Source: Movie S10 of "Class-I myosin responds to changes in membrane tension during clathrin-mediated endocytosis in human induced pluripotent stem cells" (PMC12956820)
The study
The authors use genome-edited human induced pluripotent stem cells (hiPSCs), live TIRF imaging and changes in medium osmolarity to test what the motor protein Myosin1E (Myo1E) does at endocytic sites under different membrane tensions.

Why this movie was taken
It is one of a set comparing control and Myo1E-/- colonies in isotonic (300 mOsm) or hypotonic (75 mOsm) medium, the latter used to raise membrane tension. Cells are Myo1E-/-. The frames say 75 mOsm but the published caption says 300 mOsm, so the condition is unsure. Four panels, left to right: AP2-RFP (endocytic coat; magenta in merge), Dnm2-GFP (scission factor; green), a JF635 HaloTag channel (cyan), and the merge. The third panel is labelled Myo1E-JF635, but the caption gives ArpC3-JF635 (Arp2/3 complex, branched actin), which fits a Myo1E knockout. TIRF shows the cell surface near the coverslip. One frame per second for 5 min, clock in the merge panel; imaging began about 10 s after medium was added. Scale bar 5 µm.

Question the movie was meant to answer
Without Myo1E, where is the Arp2/3 complex found in this medium, does its distribution change over time, and how does it relate to the endocytic markers?

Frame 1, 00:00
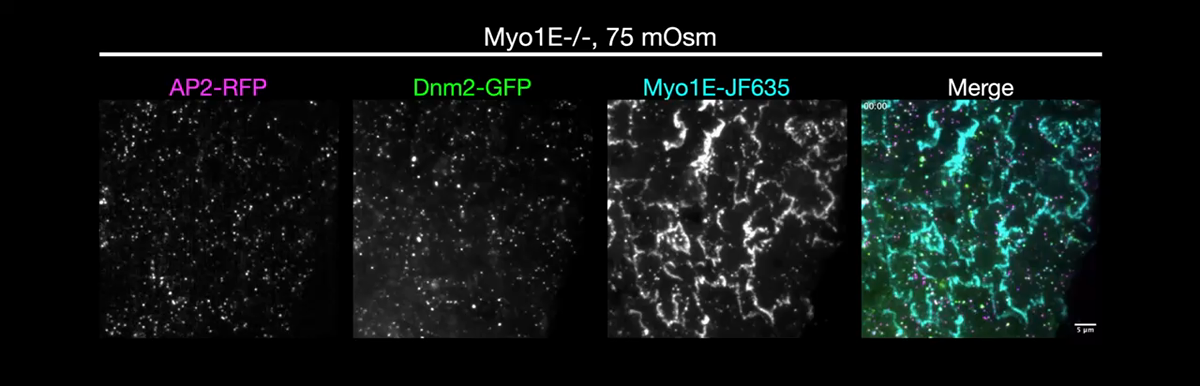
These human stem cells take up membrane by clathrin-mediated endocytosis. AP2 links the clathrin coat to cargo and lipid, and dynamin-2 gathers on the bud's neck and cuts it. Arp2/3, known to nucleate branched actin, helps bend and pinch off the bud, especially when tense membrane resists. Myo1E, a motor that binds membrane and actin, is normally recruited late, near scission, and is missing here. The experiment asks where Arp2/3 goes without it. The third channel is almost certainly ArpC3: genuinely tagged Myo1E in a companion movie gives a diffuse haze with puncta and no ribbons, whereas ArpC3 gives ribbons like those seen here.

About 10 s after medium addition, coats already populate the basal membrane as scattered AP2 puncta. Many overlap dynamin-2, as expected of sites that have begun recruiting scission machinery, while others carry mainly one marker. Arp2/3 is concentrated instead in winding ribbons and broader patches micrometres long, far larger than a coated pit. These are probably lamellipodia or ruffles at cell borders, perhaps reaching beneath neighbours, although cortical actin structures within cells are possible. Companion colonies make similar ribbons with and without Myo1E, and in 300 as well as 75 mOsm medium, so neither the knockout nor the shock is needed to form them. Fainter Arp2/3 puncta also occur, some beside endocytic spots, so Arp2/3 at pits is not excluded.

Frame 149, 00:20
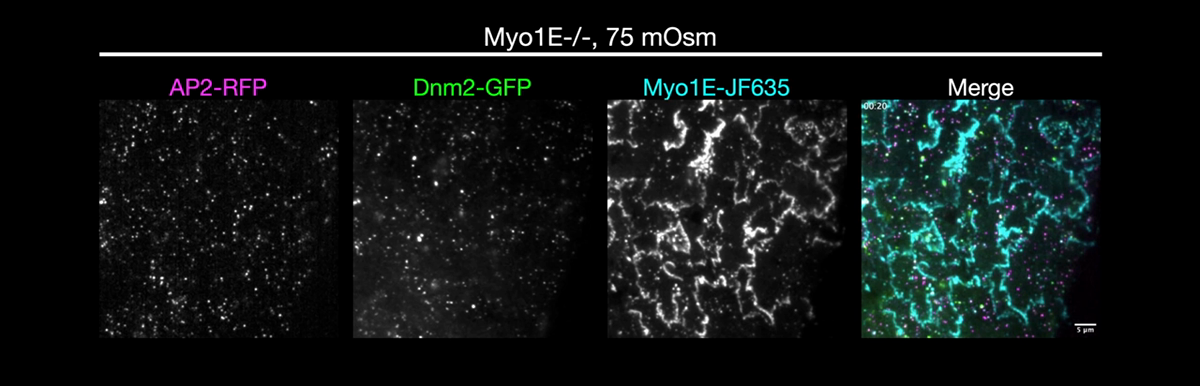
Branched-actin assemblies are being remodelled locally while most endocytic sites stay in place. Over 20 s, the Arp2/3 ribbons keep their overall routes across the colony. The broad patch becomes more beaded at its lower end, while a nearby angular enclosure keeps the rim and inner spots it already had at the start. Such reshaping without wholesale loss fits actin networks in which Arp2/3 is continually incorporated and released, probably at ruffling cell margins, though turnover itself is not measured here.

Most bright AP2 puncta, including clustered rows, persist, with only a few faint ones apparently coming or going. Several bright dynamin-2 spots also last throughout. Coats commonly live for tens of seconds or longer in other mammalian cells, so this persistence cannot yet show stalling. Small Arp2/3 puncta remain between the ribbons, some near endocytic markers, but the ribbons do not follow the coat pattern. Arp2/3 therefore remains mainly outside pits, with no clear shift toward them so far.

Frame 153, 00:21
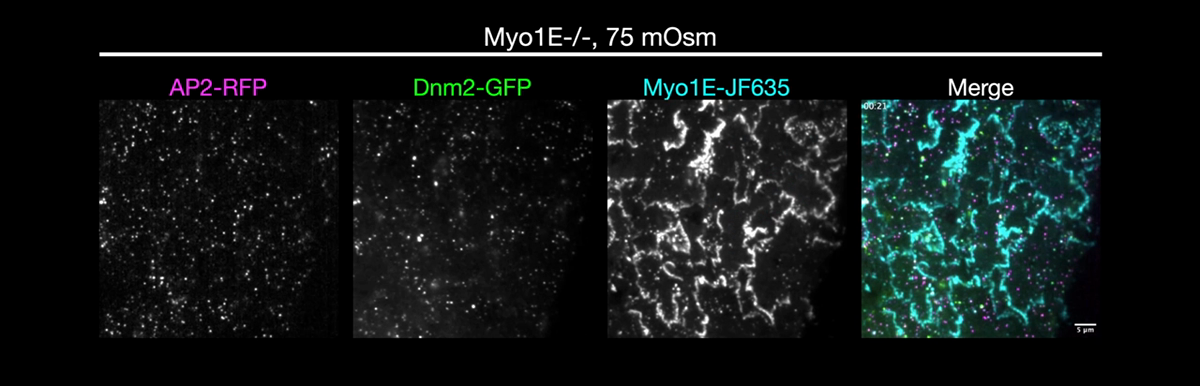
The Arp2/3 network barely changes over this one-second step. The ribbons keep their routes and bends, and both the beaded patch and the angular outline with its enclosed spots hold their form. The reshaping seen over the previous 20 s therefore probably builds up from small changes over several seconds rather than abrupt collapse or flow. Unchanged shape does not mean static actin, because Arp2/3 can exchange within a network that keeps its outline.

Many of the small Arp2/3 puncta between the ribbons recur in the same places, so they are probably real local assemblies at the basal surface rather than camera noise. Some could be actin at endocytic sites, but one second is too short to tell whether they arrive with dynamin-2. AP2 and dynamin-2 spots also largely stay in place, with no clear scission event and no shift of Arp2/3 toward coats.

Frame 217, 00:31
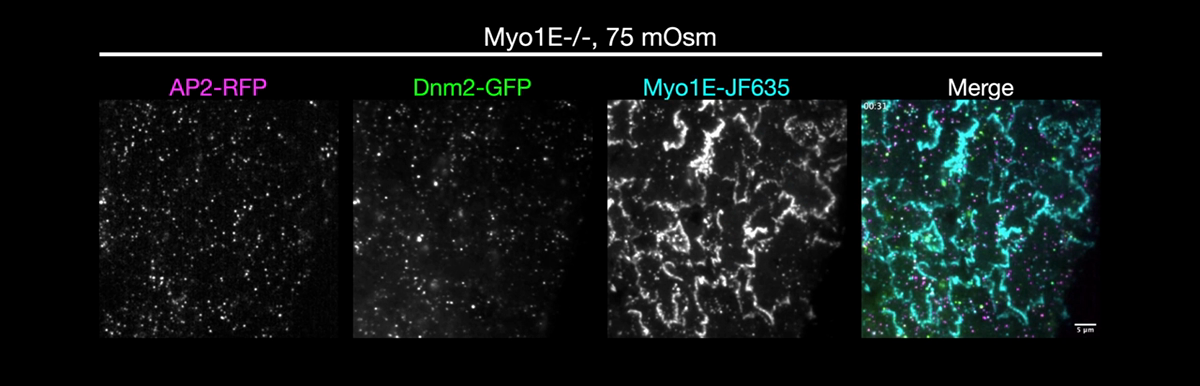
Endocytosis is still completing at individual sites while the Arp2/3 ribbons hold their routes. Between the broad patch and the hooked ribbon beside it, one coat carries AP2 and dynamin-2 with a small Arp2/3 punctum. AP2 and dynamin-2 vanish together within a few seconds at about 00:28, while the Arp2/3 lingers. This is the order expected when a bud is cut and leaves, and it shows branched actin at a pit without Myo1E.

The brightest dynamin-2 spot, near the end of that hooked ribbon, also starts to unload, losing about a third of its dynamin-2 in these 10 s while its AP2 stays. Loss of dynamin-2 with a retained coat is not ordinary vesicle release; a persistent coat, or a cluster that has shed one bud, is more likely. Its Arp2/3 falls in parallel.

The colony's outer margin carries AP2 puncta over much of its length but no continuous Arp2/3 ribbon. The strongest assemblies therefore are not simply a protruding free edge, and more probably lie at contacts or overlaps between cells, though no membrane marker confirms this. Most other bright AP2 and dynamin-2 spots stay, and Arp2/3 shows no net shift to coats.

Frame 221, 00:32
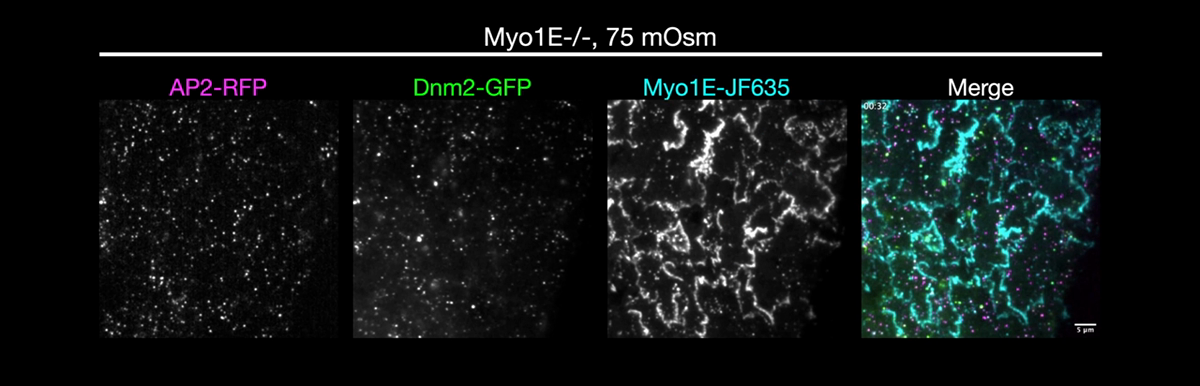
The branched-actin system does not visibly rearrange in this second. The Arp2/3 ribbons keep their bends and free ends, and the broad patch keeps the short side branches along its flanks. Any assembly and disassembly is therefore balanced or too slow to shift these outlines in one second, as in the earlier one-second step.

The angular and rounded enclosures both keep dense Arp2/3 puncta inside their rims, whereas neighbouring stretches of basal membrane carry only sparse ones. This suggests that actin nucleation is locally organised, perhaps in small ruffles or actin-rich protrusions where one cell reaches under another. Most of these puncta lack strong AP2 and are probably not coated pits. One inside the angular enclosure carries a very bright dynamin-2 spot with only weak AP2, so dynamin-2 there may sit on actin-rich membrane or an unusual pit. AP2 and dynamin-2 spots largely persist in this step, with no resolvable scission and no movement of Arp2/3 toward coats.

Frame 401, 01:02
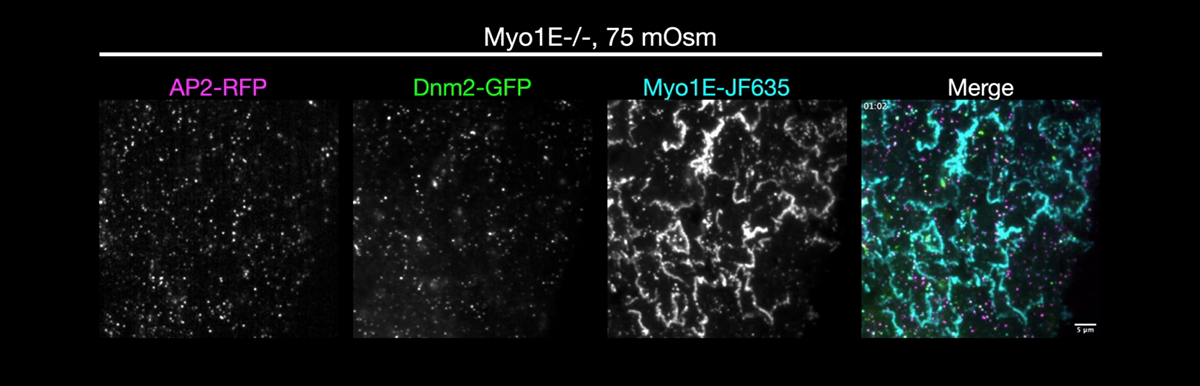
Endocytic sites finish while the cell's soluble dynamin-2 thins out. Between the broad patch and the rounded enclosure, one coat runs through a full sequence: AP2 declines from about 00:30, dynamin-2 arrives near 00:38, Arp2/3 strengthens with it, and AP2 and dynamin-2 are both gone by 00:57 while Arp2/3 remains. That is the expected order for scission, and Arp2/3 joins it without Myo1E. The bright dynamin-2 spot by the hooked ribbon has instead unloaded by about 00:40 and kept its AP2, so not every dynamin-2 loss releases a vesicle.

The diffuse dynamin-2 signal falls by about a quarter over these 30 s and diffuse Arp2/3 by about a tenth, while AP2 coats keep their brightness. This fits cytosol being diluted by swelling, as hypotonic medium would cause, although bleaching may add to it.

The Arp2/3 network is reshaped in place: the patch's lower end loosens into lobes, its shaft loses short side branches, and a faint arc nearby becomes clearer. Dynamin-2 also intensifies beside the shaft as the weak AP2 there fades, and an elongated dynamin-2 spot below the patch lasts throughout without strong AP2.

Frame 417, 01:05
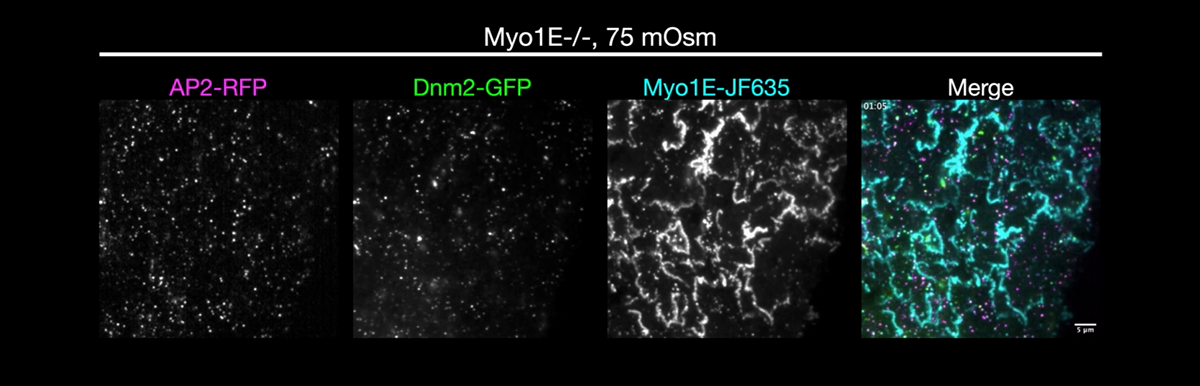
The branched-actin network essentially holds its form over these three seconds. The Arp2/3 ribbons, the lobed end of the broad patch and the enclosures all keep their outlines. The faint arc below the patch also persists, so its earlier strengthening was not a momentary flicker. This again fits nucleation and disassembly in near balance, with reshaping that takes tens of seconds to show.

The angular enclosure still holds its bright dynamin-2 spot on an Arp2/3 punctum, with a weaker haze around it and no comparably strong AP2. Dynamin-2 there may be associating with actin-rich membrane rather than with an ordinary coated pit, since it is known from other work to bind actin and its regulators and to gather on lamellipodia and podosomes [PMC3857171]; locally raised or folded membrane is an alternative. The elongated dynamin-2 spot below the patch likewise stays put, whereas a scission burst would be expected to fade. AP2 puncta largely persist, and Arp2/3 shows no shift toward them.

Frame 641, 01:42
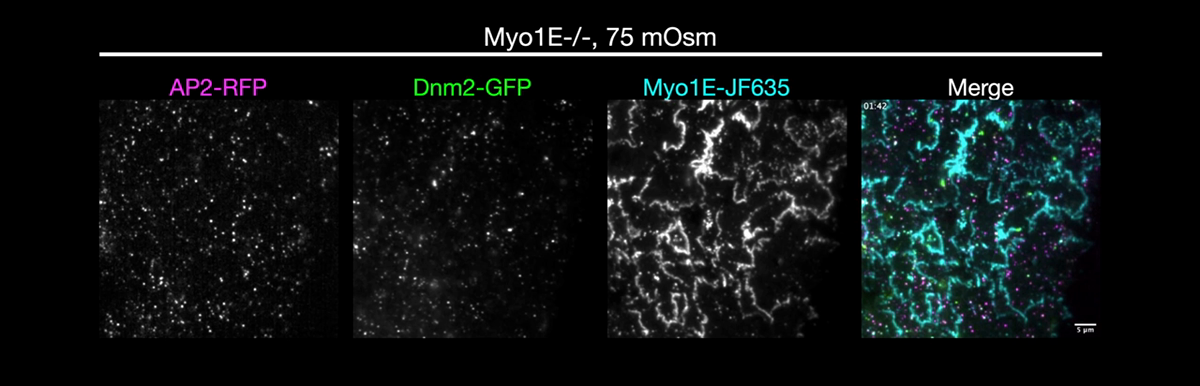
Dynamin-2 is leaving one actin-rich site and building at another, while a few coats complete. Inside the angular enclosure, the long-lived bright dynamin-2 spot holds until about 01:30, then loses about half its signal by 01:42. Arp2/3 beneath it begins to fall some 15 s earlier, so actin loss precedes dynamin-2 loss. On the compact Arp2/3 knot, the hooked side arm already carries dynamin-2 at its tip at 01:05. As Arp2/3 at the tip thins, mostly after 01:24, dynamin-2 there rises by about half into a short streak. A fold losing its actin while keeping curved, dynamin-2-rich membrane is one explanation; membrane moving within the TIRF range is another.

Two ordinary coats are lost at about 01:18. Above the knot, AP2 and dynamin-2 disappear together within seconds as an Arp2/3 punctum rises; near the hooked ribbon, another coat loses both with no visible Arp2/3. Scission therefore seems possible here with and without detectable branched actin.

Beside the patch's shaft, a small Arp2/3 punctum appears on the dynamin-2 spot and peaks with it around 01:25 to 01:35, without AP2. Ribbons otherwise keep their routes.

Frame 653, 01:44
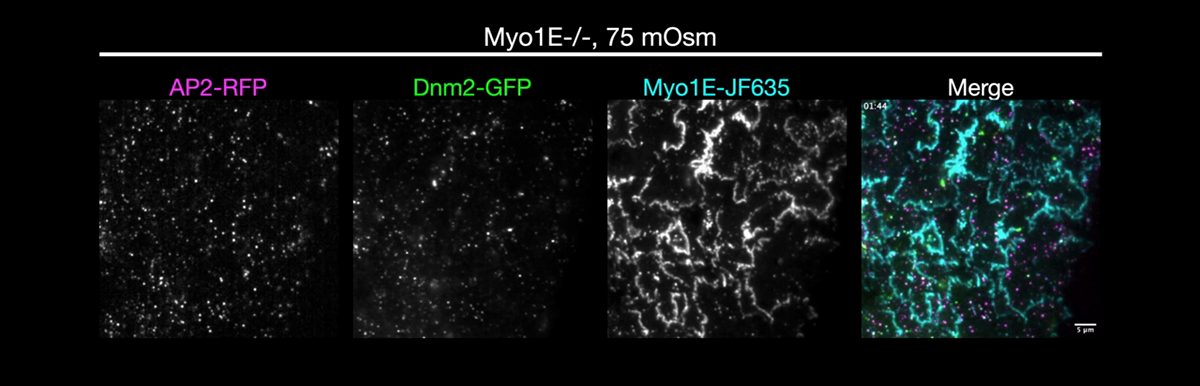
The branched-actin network does not visibly rearrange over these two seconds, but dynamin-2 keeps shifting. Inside the angular enclosure its once bright spot continues to dim, so that unloading, begun about 12 s ago, is fast compared with the ribbons around it. On the compact knot the side arm's Arp2/3 fades slightly further, while the dynamin-2 streak on its outer part is as bright as it has been. Dynamin-2 there has lasted well beyond a momentary flicker, but two seconds cannot separate stable binding to a fold from the late phase of endocytosis.

The long-lived elongated dynamin-2 spot below the patch lies close to a faint, diffuse Arp2/3 haze rather than a sharp ribbon. This may be a membrane fold or internal compartment slightly above the basal surface, though blurred light from the bright patch nearby could contribute.

AP2 puncta largely persist, and neither a clear scission event nor a shift of Arp2/3 toward coats is seen in this step.

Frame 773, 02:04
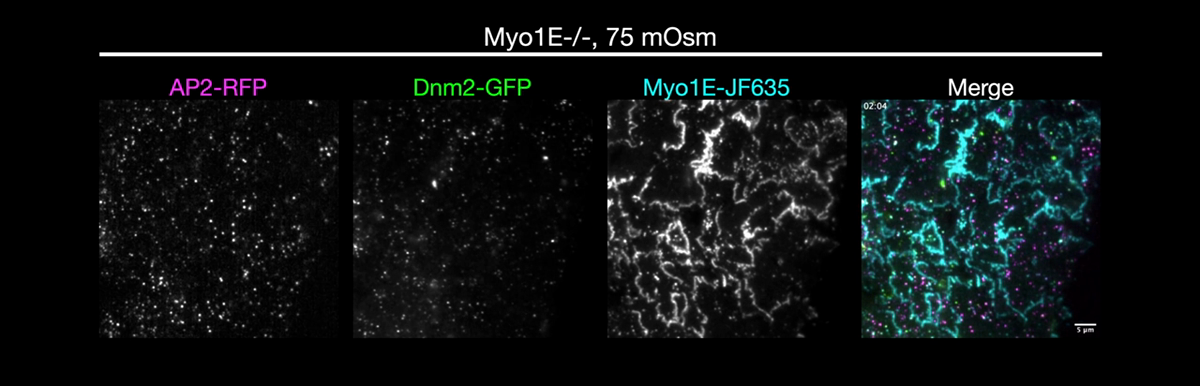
Dynamin-2 turns over quickly at some sites while the branched-actin network changes slowly. The streak on the compact knot's side arm declines from its peak near 01:44 and is mostly gone by about 02:00. Dynamin-2 there was therefore transient, which fits a fold or tubule being cut or flattening, although its leaving the TIRF range would look the same. A weak Arp2/3 punctum at the arm's tip sharpens slightly afterwards, but there is no clear actin burst as the streak fades. The angular enclosure has also lost nearly all its bright dynamin-2 by about 01:50, leaving Arp2/3 rim and inner puncta behind.

A compact dynamin-2 spot just below the rounded enclosure, present since the recording began, strengthens from about 01:54 through 02:04. It has no comparably strong AP2, so persistent curved membrane or an internal compartment gaining dynamin-2 is more likely than a newly formed pit. The elongated spot below the patch persists throughout, probably as a different kind of structure.

The broad Arp2/3 patch reshapes slightly at its lobed end, but ribbons and enclosures keep their layout. AP2 puncta mostly remain, and Arp2/3 still does not redistribute to coats.

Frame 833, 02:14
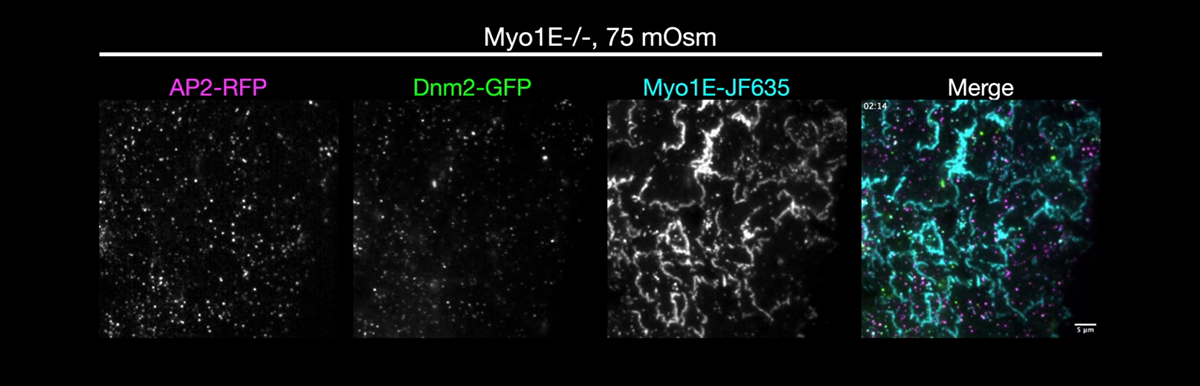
The branched-actin network stays in near balance over these 10 s. Arp2/3 ribbons keep their routes, the angular and rounded enclosures keep their rims and inner puncta, and the broad patch changes only in the fine loops of its lobed end. More than two minutes in, Arp2/3 still shows no general move from ribbons to coats.

Dynamin-2 again behaves differently from site to site. The spot below the rounded enclosure is now about half as bright again as at 01:54, on top of the dynamin-2 it has carried since the start. A site occupied for more than two minutes without strong AP2 is unlike a single vesicle being cut, and is probably a fold or compartment that loads and unloads dynamin-2. The elongated spot below the patch keeps about the brightness it has had throughout, so it too is long-lived. Many AP2 puncta persist, with no clear sequence from coat to dynamin-2 burst to loss in this interval.

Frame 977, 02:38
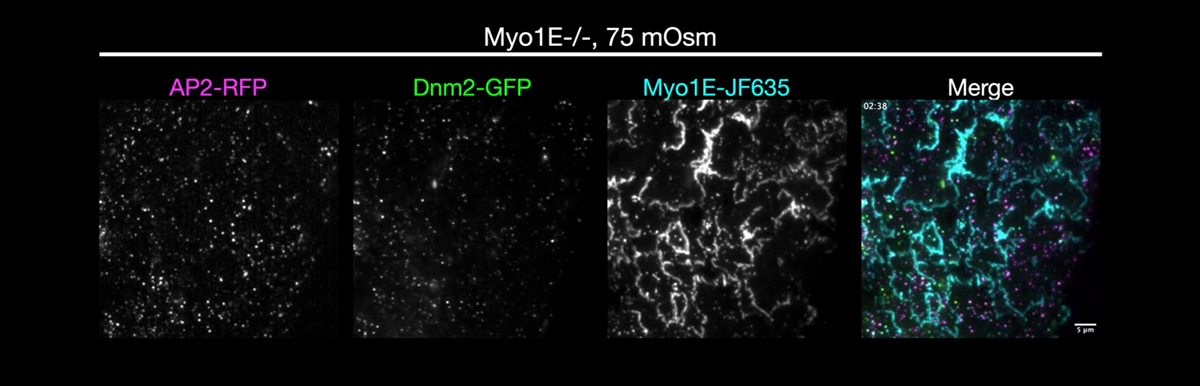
Dynamin-2 is leaving several sites while coat turnover has become slow. Beside the broad patch's shaft, the dynamin-2 spot that had lasted since the start drops by about two-thirds between 02:25 and 02:35, with no AP2 left and no Arp2/3 burst. This loss is fast enough for a cutting event on a fold or tubule, although a move out of the TIRF range would look the same. The spot below the rounded enclosure instead dims only partly from its recent peak and does not vanish, and the elongated spot below the patch begins to weaken.

Of roughly 200 bright AP2 coats, only about seven vanished between 01:20 and 02:20, against about 33 in the minute before. Few new ones appeared. The coats therefore seem to be stalling rather than maturing, as raised membrane tension is known to cause in other cells [PMC9532848], though tension is not measured here.

The patch's lobed end draws its fine loops into a more compact base, probably local remodelling of a ruffle or cell contact. The angular enclosure keeps its rim and the rounded enclosure's rim thins, while Arp2/3 still does not shift to coats.

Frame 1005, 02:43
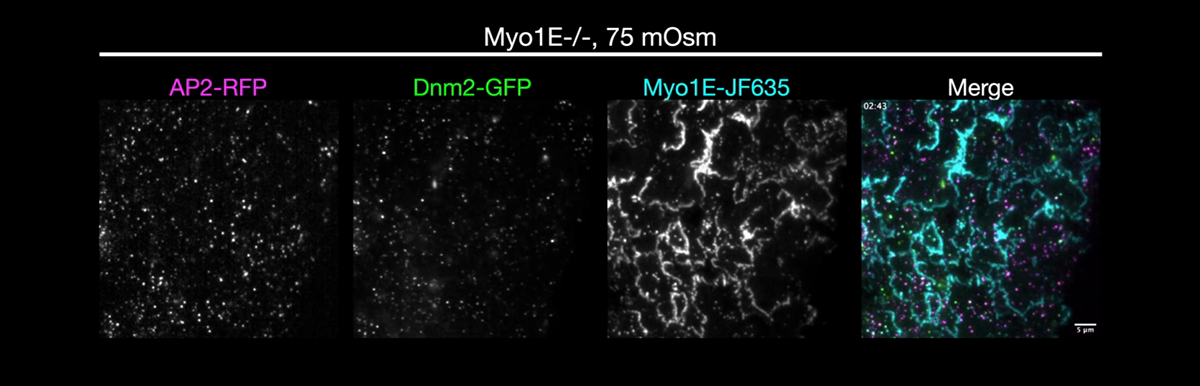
The branched-actin network holds its layout over these five seconds and turns over only in small details. At the compact base of the broad Arp2/3 patch, two short prongs on one flank resolve into a clearer small loop, so this base is still being remodelled after its earlier compaction. Within the angular enclosure the two clear Arp2/3 puncta both remain. A third, much fainter one drops to background, ending a decline that began before the bright dynamin-2 over it was lost. Small Arp2/3 assemblies there are thus lost over tens of seconds, one at a time, while the rim stays, although a punctum leaving the TIRF range would look similar.

The elongated dynamin-2 spot below the patch persists without the abrupt drop expected at scission, which again suggests a long-lived structure rather than a single pit. Most bright AP2 puncta also remain. Arp2/3 shows no net shift toward coats, so its ribbon-dominated distribution is still stable.

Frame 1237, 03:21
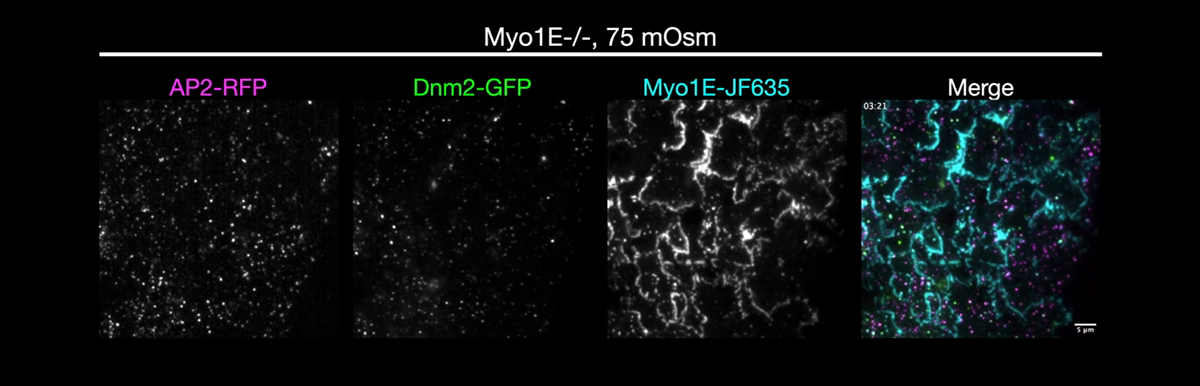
The branched actin of the rounded enclosure is breaking up. Its Arp2/3 rim, still traceable at 02:43, becomes a loose scatter of short beads by 03:21, so what had been the colony's cleanest closed outline is no longer held. A protruding overlap or ruffle there has probably collapsed or withdrawn, though lifting out of the TIRF range is possible. In the angular enclosure the rim stays but one of the two inner Arp2/3 puncta fades, mostly between 02:45 and 03:10, leaving one prominent spot. At the broad patch's base, the small Arp2/3 loop sharpens into a nearly closed outline.

Dynamin-2 unloads slowly from the elongated spot below the patch, losing about 40% over these 38 s and becoming diffuse. This gradual loss, without strong AP2 or an Arp2/3 burst, fits a fold or internal compartment better than a single scission; drift in height and bleaching could contribute.

Coats remain almost frozen. Between 02:20 and 03:20 only about four of some 220 bright AP2 sites disappear and no clear new ones are counted. More than three minutes in, Arp2/3 still shows no general shift to coats.

